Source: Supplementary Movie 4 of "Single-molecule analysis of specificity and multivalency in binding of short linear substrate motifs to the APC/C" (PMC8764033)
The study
The authors develop a single-molecule off-rate assay to study how short substrate motifs (degrons) interact with the APC/C, a ubiquitin ligase that acts in mitosis, and its activators Cdc20 and Cdh1. There are no cells: purified budding yeast proteins are tethered to PEG-coated glass and imaged by TIRF microscopy, which lights only a thin layer near the glass.

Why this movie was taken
It is one of a set comparing different tethered proteins and peptides. Here APC/C carrying Cdh1 is held by an antibody against a tag on Cdh1, and a Cy5-labelled peptide of the Hsl1 D box, a degron, is in solution. Only the Cy5 channel is shown, in greyscale, as one panel; bright spots are Cy5 signal at the glass. The APC/C also has a GFP tag, not seen here. Oxygen scavengers limit bleaching. 100 frames, listed as 5 s apart (about 8 min; the main figure legend instead mentions 100 ms continuous exposure), played at 10 frames per second. No scale bar or clock; 300 by 300 pixels.

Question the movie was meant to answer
Does the peptide interact with Cdh1-activated APC/C, and if so, how long does each interaction last?

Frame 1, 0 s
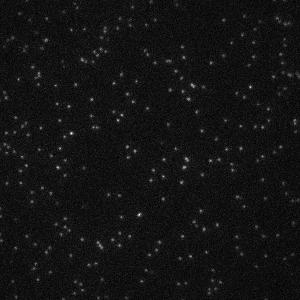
The APC/C is the ubiquitin ligase that marks mitotic regulators for destruction, and here the purified yeast enzyme is held on glass through its activator, Cdh1. Cdh1 helps it choose substrates: from other work, a D box sits in a cleft of the activator's WD40 propeller, and its tail contacts the neighbouring core subunit Apc10, called Doc1 in yeast [PMC12401543]. Because one short motif makes only a small contact, substrates normally combine several degrons to stay long enough to be ubiquitinated. This experiment isolates one such contact, asking how long a single Hsl1 D box stays before it leaves.

Many peptides are already at the surface at the first time point. About 240 separate Cy5 spots are scattered without order, as expected for randomly tethered complexes. Peptide free in solution diffuses too fast to form a spot and adds only to the dim background, so each spot probably marks a peptide held through much of the exposure. Most spots are similarly faint, consistent with one dye each; the few brighter ones may be two neighbouring peptides or a small aggregate. Without the GFP channel, I cannot tell peptide on APC/C-Cdh1 from peptide stuck to glass, and one frame says nothing about dwell time.

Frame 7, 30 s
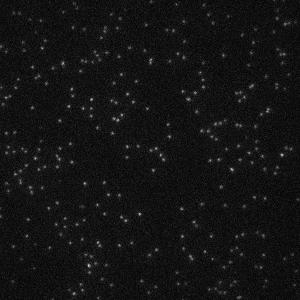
The D-box peptides are exchanging at the surface: individual molecules come and go while overall occupancy stays about the same. Many peptides present at 0 s have left by 30 s, and others have landed at previously dark places, including a small group that filled in over about 15 s and then stayed. Arrivals from solution therefore roughly balance losses, close to a binding steady state. Spots appear and vanish abruptly without drifting, as expected for single peptides docking on fixed receptors.

Dwell times vary widely. Some peptides are gone within one or two frames, while others remain in place throughout, as chance dissociation of a weak contact would produce. One of the brightest spots dropped to ordinary brightness by 10 s and held there, supporting two dyes together, one of which left or bleached. Bleaching could also account for some other losses, and without the GFP channel some long stays may be peptide stuck to glass.

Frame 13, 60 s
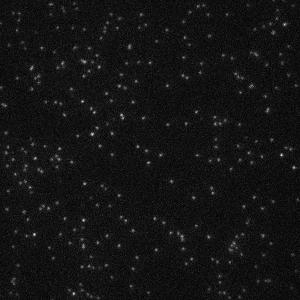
The D-box peptides keep exchanging near steady state: by 60 s many of those present at 30 s have been replaced, yet about 270 spots are present, a number close to that at 30 s. Neighbouring peptides leave independently. In a row near the middle of the field, one was gone by 35 s, another by 50 s and two more by 55 and 60 s, while others stayed and a new one landed among them. Such staggered losses fit each contact breaking by chance, with no sign that one departure triggers another.

Dwell times still span a wide range. One newcomer arrived at 45 s and was gone by 55 s, whereas other peptides stayed for the whole 30 s. A close pair lost one member between 50 and 55 s, leaving its partner. Steady arrivals show that the surface still offers vacant sites, but cannot by themselves separate unbinding from bleaching. With samples 5 s apart, an apparently long stay could also hide departure and quick rebinding.

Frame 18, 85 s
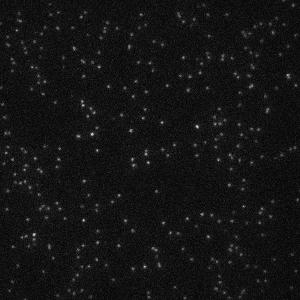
The D-box peptides keep turning over, with about 290 bound at 85 s against about 270 at 60 s. So small a rise could come from chance differences between arrivals and losses, so it need not mean that sites are filling. Near the middle of the field, one peptide landed beside another at 65 s and both remain. Nearby, one arrived by 70 s and a second joined it by 80 s, while an older neighbour left between 75 and 80 s. In another pair, one peptide persisted while its partner was lost after 80 s. At least one visit was caught only at 80 s.

One apparently long stay was really a replacement: a second peptide bound right beside an existing one by 80 s, and by 85 s only the newcomer remained. Such near-coincident sites could lengthen measured dwell times. Elsewhere a peptide landed at 65 s and its spot about doubled by 70 s and stayed bright, probably because a second dye bound within the same unresolved spot; its first level already matched one dye, so an arrival caught partway through the exposure is unlikely.

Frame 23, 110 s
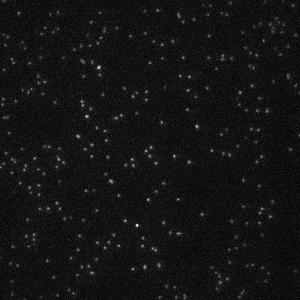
The D-box peptides keep exchanging with little change in overall occupancy, so arrivals still roughly match losses at 110 s. In the sparsest part of the field, one peptide has stayed since 85 s; a second landed nearby by 90 s and also remains, while another visitor seen at 90 and 95 s was gone by 100 s. A different close pair persisted throughout, and a new peptide joined it at 110 s.

Several spots changed brightness in steps. One ordinary spot in the upper part of the field brightened abruptly between 95 and 100 s and held that level, strengthening the idea that a second dye can bind within an unresolved spot. Conversely, a bright spot dropped to ordinary brightness between 105 and 110 s, as expected when one of several dyes unbinds or bleaches. The brightest spot now arrived only at 110 s; it could be a small peptide aggregate or several dyes close together, so it should not be counted as a single binding event.

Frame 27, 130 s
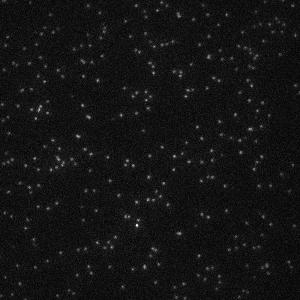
The D-box peptides keep exchanging at steady occupancy. A patch toward the left edge that was dark at 110 s held about half a dozen by 130 s, while near the middle a tight trio was reduced to one original member. A different close group of four lasted the whole interval and gained two neighbours at 130 s. That vacant sites fill while crowded ones empty fits independent contacts rather than cooperative binding.

Bright spots lost signal in steps. One of the two brightest at 110 s was ordinary by 115 s and gone by 125 s, which favours several dyes or a transient aggregate over a lastingly stuck clump. Another stayed bright until 125 s, then fell to ordinary brightness. The other brightest spot dimmed at 125 s but was bright again at 130 s; Cy5 blinking or quick rebinding could do this, so a brief dark gap need not mean the peptide left.

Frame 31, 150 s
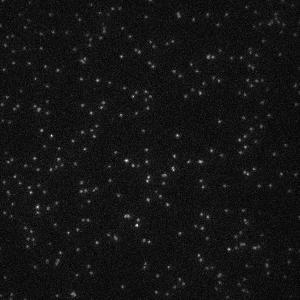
The D-box peptides continue to exchange with no clear change in overall occupancy at 150 s, so binding is still near steady state. Three peptides landed near one another between 140 and 145 s and remain. Below the middle of the field, a group of five was intact at 135 s, but two peptides were gone by 140 s and a third by 145 s. Independent exits can cluster by chance, so these do not imply cooperation.

An elongated bright spot left of centre faded over 135 to 140 s and was gone by 145 s, probably two unresolved peptides leaving or bleaching one after the other. The bright spot that flickered earlier dimmed again at 135 s and was bright by 140 s. Such repeated recovery at one site fits blinking within a multi-dye cluster or rapid rebinding, and makes permanent bleaching unlikely as the cause of those dips. Meanwhile, one member of a trio brightened sharply at 140 s and stayed bright, probably as another dye bound beside it.

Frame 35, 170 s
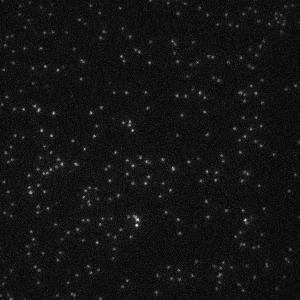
The D-box peptides are still exchanging near steady state at 170 s, with no clear change in occupancy. Above the middle of the field, a patch dark at 155 s held two peptides at 160 s and a tight group of four by 165 s, all still there at 170 s. Just above it, a loose group of about five had largely emptied by 165 s. This again fits independent binding to fixed sites, though one such cluster cannot exclude local crowding of tethered complexes. Another peptide nearby was caught only at 160 s.

Several signals fell in steps. A bright spot right of centre became ordinary at 165 s and was gone by 170 s, as expected for two dyes lost one after the other, and another bright spot became ordinary at 165 s and held there. A third fell at 155 s to a faint but persistent level, so a dim remainder can outlast the main loss and blur where a dwell ends.

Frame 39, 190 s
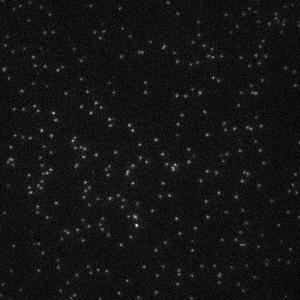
The D-box peptides are still exchanging near steady state at 190 s, with overall occupancy little changed. Left of centre, a sparse patch with two peptides at 175 s held four by 180 s, gained another by 185 s and remains crowded, showing that vacant sites were still accessible three minutes in. Nearby, peptides added by 175 and 180 s made a short row; its middle member left by 185 s, leaving two pairs, and one of the pairs had exchanged a member for a close neighbour by 190 s. The alignment was probably chance.

The two brightest neighbours below the middle behaved differently: one became ordinary at 180 s and was gone by 185 s, while the other stayed bright throughout. Stepwise loss fits several dyes leaving or bleaching; the survivor could be a stuck aggregate or a repeatedly refilled site. Another spot, already present at ordinary brightness since 170 s, about doubled at 185 s and was near its old level by 190 s, as if a second dye visited the same unresolved spot only briefly.

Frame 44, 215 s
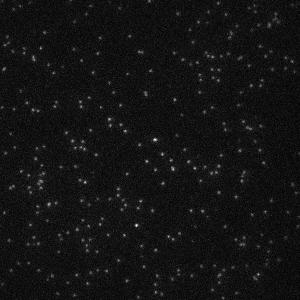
The D-box peptides are still exchanging at 215 s with overall occupancy little changed, so binding remains near steady state. Left of centre, a cluster of four peptides lost one member and gained a neighbour by 200 s, then lost two more after 210 s, leaving the newcomer beside what is probably one original. The cluster therefore outlasts most of its individual contacts. Farther left, a bright signal landed at 210 s and stayed.

A persistent peptide spot near the middle brightened sharply only at 215 s and looks elongated, probably because a second dye bound beside the first. Nearby, an elongated signal held through 210 s, then shrank to one ordinary spot, as if one of two close peptides left or bleached.

The brightest spot below the middle has outlasted its neighbours, which were gone by 200 s; it dimmed slightly at 210 s and recovered. That long stay more strongly suggests a stuck aggregate or several dyes together than one D-box contact, though refilling remains possible.

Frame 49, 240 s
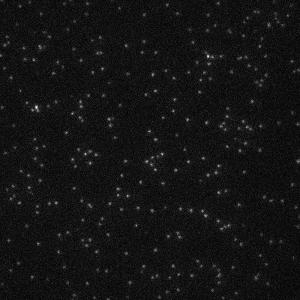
The D-box peptides are still exchanging at 240 s with little net change in occupancy. Left of centre, a tight cluster of five present at 215 s had almost entirely gone by 235 s, while newcomers formed a looser group just below it by 240 s, around one neighbour present throughout. Near the middle, three peptides seen at 215 s remain, but one joined them by 230 s and more by 240 s. Old contacts thus persist beside new ones, as expected for independent dissociation with widely spread lifetimes.

The long-lived brightest signal below the middle stayed bright through 225 s, then fell in one step to ordinary brightness by 230 s and held there. This step favours several dyes over an intact aggregate, though some could still be stuck. The signal near the middle that brightened at 215 s returned to ordinary at 240 s, probably because the extra dye unbound or bleached after roughly 25 s. A new bright signal appeared toward the left edge only at 240 s.

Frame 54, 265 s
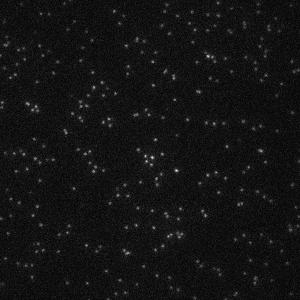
The D-box peptides are still exchanging at 265 s with overall occupancy little changed, so binding remains near steady state. Right of the middle, a tight group thinned to three peptides by 245 s, two by 250 s and one by 255 s; that survivor remained and gained a neighbour at 265 s. Lower down, a trio held through 255 s, left only a dim remnant at 260 s and was gone by 265 s, while a close pair nearby lasted throughout. Gradual and near-simultaneous losses can both arise from independent unbinding, although bleaching may contribute.

Near the middle, a newcomer joined three older peptides by 250 s, and these four stayed close together. One of the four had doubled in brightness at 245 s and stayed bright, and a persistent spot beside them nearly doubled at 250 s and also stayed bright, in each case probably as another dye bound. The bright signal that appeared toward the left edge at 240 s had dimmed by 250 s among a group of ordinary spots, which favours briefly overlapping dyes or a transient aggregate over a lastingly stuck clump.

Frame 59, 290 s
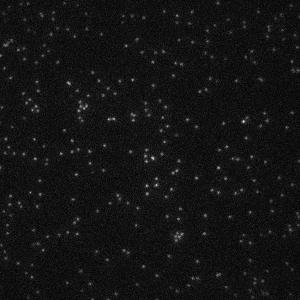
The D-box peptides are still exchanging near steady state at 290 s, with no clear change in occupancy. Left of centre, a trio of bound peptides grew to a tight cluster of five or so by 280 s, which remains crowded. Near the middle, the close group of four survived through 285 s, gaining a neighbour just above, then lost its lowest member by 290 s. A pair right of the middle had lost one peptide by 270 s, yet its partner stayed throughout. Such uneven stays continue to fit independent dissociation.

The bright signal just right of that middle group fell to ordinary brightness at 280 s and held there while a newcomer landed beside it by 285 s, probably one dye lost from a multi-dye spot. Conversely, a persistent peptide further right brightened at 285 s and stayed bright, as expected if a second dye bound within its unresolved spot. The bright signal in the upper part of the field lasted through 280 s, dropped to ordinary brightness at 285 s and was gone by 290 s, as if two dyes were lost one after the other by unbinding or bleaching.

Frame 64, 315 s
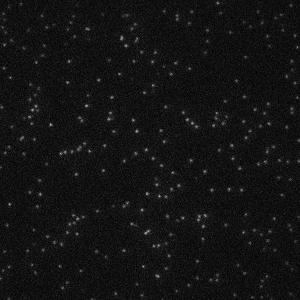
The D-box peptides are still exchanging at 315 s with no clear change in overall occupancy, so arrivals and losses remain close to balance after five minutes. Two crowded patches emptied: the tight cluster left of centre was mostly gone by 300 s, and the one below the middle, still about five peptides at 300 s, had almost disappeared by 305 s. Meanwhile, a group of five or so assembled right of the middle by 310 s, and a pair that formed by 295 s in the lower half lasted through 315 s, when another peptide joined it. In a column near the middle, four peptides at 295 s became three, then one by 305 s, and that survivor had been there since 290 s. Neighbours again show very different stays.

Beside that column, a bright signal fell to ordinary brightness at 295 s and then persisted, as if one dye was lost while another remained. The bright signal further right, which rose at 285 s, fell similarly by 305 s, favouring a transient second dye.

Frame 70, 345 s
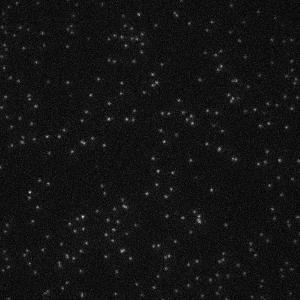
The D-box peptides are still exchanging at 345 s with no clear change in overall occupancy. The upper part of the field filled from about six peptides to a crowded group of ten or so over 320 to 335 s and remains crowded, so vacant sites are still accessible almost six minutes in. Below and left of the middle, a sparse patch gained a pair by 330 s and a close trio by 335 s, all still there. By contrast, a row of about seven left of centre had thinned by 335 s to a close pair and two neighbours, which then held. In a group of six near the middle, four sites remain occupied and two are now empty, again as expected for independent contacts.

Two ordinary signals brightened in only one frame. The one at 335 s then returned to its earlier level, probably as a second dye visited briefly. The other, at 325 s, was nearly dark by 330 s and occupied at ordinary brightness again by 340 s, so both dyes left or blinked off and the site, or one beside it, was filled again. An elongated signal below the middle shrank by 320 s and was gone by 330 s, fitting two dyes lost one after the other by unbinding or bleaching.

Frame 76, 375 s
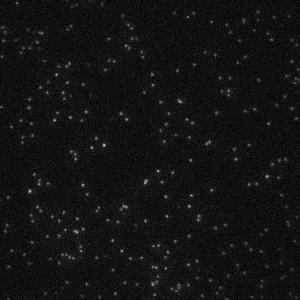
The D-box peptides are still exchanging at 375 s with overall occupancy little changed, so neither net loss nor depletion of the supply in solution is apparent after six minutes. Left of centre, a tight trio assembled by 355 s and then held, with a fourth peptide seen only at 355 s. Just above it, a close pair lost one member by 365 s and the other by 375 s. The crowded upper group of 345 s has thinned, while more peptides occupy the upper-left part of the field.

Two ordinary spots brightened and later returned to their earlier level. One below the middle was bright from 350 to 365 s, and one toward the right edge from 355 to 370 s, probably each hosting a second dye for roughly 15 to 20 s before it left or bleached. Another, left of centre, brightened by 355 s and stayed bright as two neighbours joined by 370 s. A peptide that landed near the middle by 360 s became brighter and elongated at 375 s, as if another bound beside it.

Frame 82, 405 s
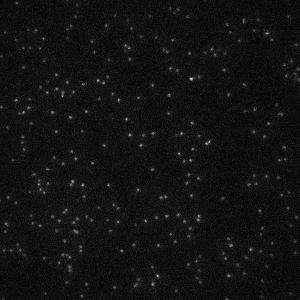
The D-box peptides are still exchanging at 405 s with overall occupancy little changed. Just above and left of the middle, a dark patch gained peptides one at a time at 385, 390, 395 and 400 s, and all four remain, as independent arrivals at vacant sites would produce. By contrast, right of the middle, a group crowded at 395 s had thinned by 400 s, with at least two peptides caught in only that frame. The tight trio left of centre lost one member at 385 s, yet its other two sites stayed occupied throughout.

The bright signal left of centre fell to ordinary brightness at 380 s and held there, so its extra dye lasted about 25 s, while its two older neighbours left by 385 and 390 s. The elongated signal near the middle shrank to one ordinary spot at 385 s and was gone by 395 s, supporting two dyes that unbound or bleached in turn. In the upper half, a peptide that landed by 380 s brightened sharply only at 405 s, probably as further dyes joined it.

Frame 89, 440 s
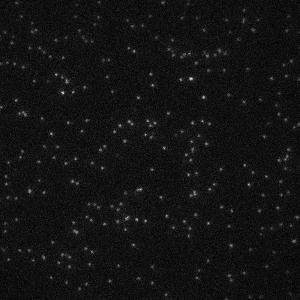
The D-box peptides are still exchanging at 440 s with overall occupancy little changed. Of the four peptides that had filled the patch just above and left of the middle, the lowest left by 410 s and another faded by 415 s and was gone by 420 s. Just above and left of these, a loose chain assembled by 430 s, became most crowded at 435 s, then lost members while several stayed. A crowded group farther left thinned over the same period, so losses and new arrivals again occurred side by side.

The upper signal that brightened at 405 s stayed bright throughout, probably several dyes together or a small aggregate rather than one peptide. A signal in the upper left brightened by 420 s and held, as if another dye bound. Conversely, one low in the field was bright from 410 to 420 s, then ordinary by 430 s, fitting a transient second dye that unbound or bleached. A new bright signal right of the middle appeared only at 440 s.

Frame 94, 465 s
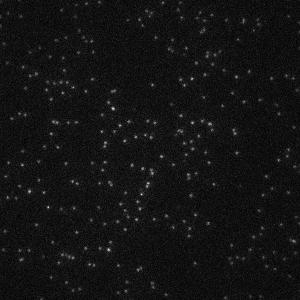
The D-box peptides are still exchanging at 465 s with overall occupancy little changed. Just below the middle of the field, a close pair was gone by 455 s, while newcomers nearby formed a short chain by 460 s that held and gained neighbours above it by 465 s. By contrast, three peptides in a row right of the middle stayed throughout, and a tight trio above the middle lost one member by 450 s while the other two remained. New and old contacts thus still coexist after more than seven minutes.

The upper signal that brightened at 405 s fell to ordinary brightness by 460 s and held there. After about 50 s, this step favours several dyes, with some lost by unbinding or bleaching, over an intact aggregate. The signal right of the middle that appeared bright at 440 s had dimmed by 450 s. Left of the middle, another landed bright at 455 s, dimmed at 460 s and recovered at 465 s, probably through Cy5 blinking or quick rebinding.

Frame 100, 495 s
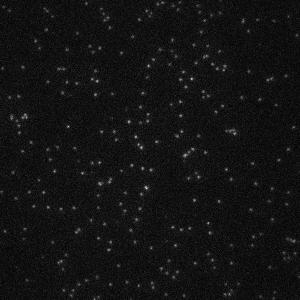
The D-box peptides are still exchanging at 495 s, the end of the movie, with overall occupancy little changed. The row of three right of the middle lost two peptides by 485 s and its last by 495 s. Just below it, a pair present since 470 s gained a third peptide between them at 490 s, and one end brightened at 495 s. Below the middle, a peptide bound throughout was joined by a close, bright neighbour at 470 and 475 s, which was gone by 480 s, whereas a group toward the left edge filled by 470 s and stayed crowded.

The bright signal left of the middle vanished by 480 s, while one low in the field fell to ordinary brightness by 490 s, probably having lost one of several dyes by unbinding or bleaching.

The movie thus shows repeated, reversible contacts, from visits caught in a single frame to stays of minutes, with an average apparent stay of about half a minute. A true off-rate still needs GFP colocalization, bleaching correction and a control lacking APC/C-Cdh1.

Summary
The APC/C is a ubiquitin ligase whose activator, Cdh1, helps it recognise degrons. From other work, a D box lies in a cleft of the activator's propeller, with its tail against Apc10/Doc1 [PMC12401543]. Here each Cy5 spot is probably an Hsl1 D-box peptide held at the glass, ideally by tethered APC/C-Cdh1; freely diffusing peptide only adds background.

About 240 peptides were already bound at 0 s. Occupancy stayed between about 235 and 300 (average 260) through 495 s, the spread expected from chance, so arrivals and losses stayed near balance. The pattern of occupied sites, however, was largely replaced between 0, 130, 240, 345 and 495 s. Patches emptied and filled repeatedly: one near the left edge filled by 130 s, another below the middle emptied by 305 s, and the upper field crowded by 335 s. Close neighbours left in the same frame no more often than distant peptides (about 4% against 5% of pairs), as independent contacts would. Bright spots rose and fell in steps, probably as extra dyes bound, left or bleached.

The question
The movie answers this largely. It clearly shows reversible peptide contacts at the surface: spots are replaced throughout, as comparison of 0, 130 and 495 s shows, and new ones still land at 490 s. Apparent stays averaged about 35 s. Half of the arrivals were gone within about 20 s, and the longer stays decayed with a time constant near 45 s. These times assume 5 s frames, the interval given in the movie's description. Arrivals reach full brightness in their first frame, so each exposure is short compared with the interval, which does not fit continuous imaging.

Specificity to APC/C-Cdh1 is not shown within this movie, which lacks GFP and a bare surface. Companion movies support it, although their exposures differ: APC/C without activator shows almost no lasting spots, and a mutant D box on the Cdh1 WD40 domain leaves mainly a dozen fixed ones. Bleaching, blinking, rebinding and missed short visits still prevent a true off-rate from these frames alone.

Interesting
First, the occupied pattern was largely replaced while occupancy held. Later arrivals landed on previously used positions only 17% of the time, against 10% by chance; in the companion APC/C-Cdc20 movie it was 53% against 17%. Vacant sites here may greatly outnumber occupied ones, or some visits may be to bare glass. Mapping repeat visits onto GFP positions while titrating peptide would distinguish them.

Second, some ordinary spots brightened and fell back in steps, such as one bright from 350 to 375 s. I am fairly confident of multiple dyes. Only about 3% of spots were clearly brighter than their surroundings, close to what chance overlap of unresolved neighbours predicts, so paired complexes on one antibody are not needed to explain them. Counting GFP bleaching steps at these spots would test for pairs.

Third, visits seen in one frame were in excess: 28% of arrivals were lost after one frame, against about 12–15% per frame later. Some may be detection noise, but tethering through Cdh1 could also capture Cdh1 without APC/C. In the companion movie, contacts on the Cdh1 WD40 domain alone averaged about 0.4 s, so most would be seen here at most once. The link is a guess. Dwell distributions for GFP-positive sites and Doc1-mutant APC/C, corrected for bleaching, would test it.

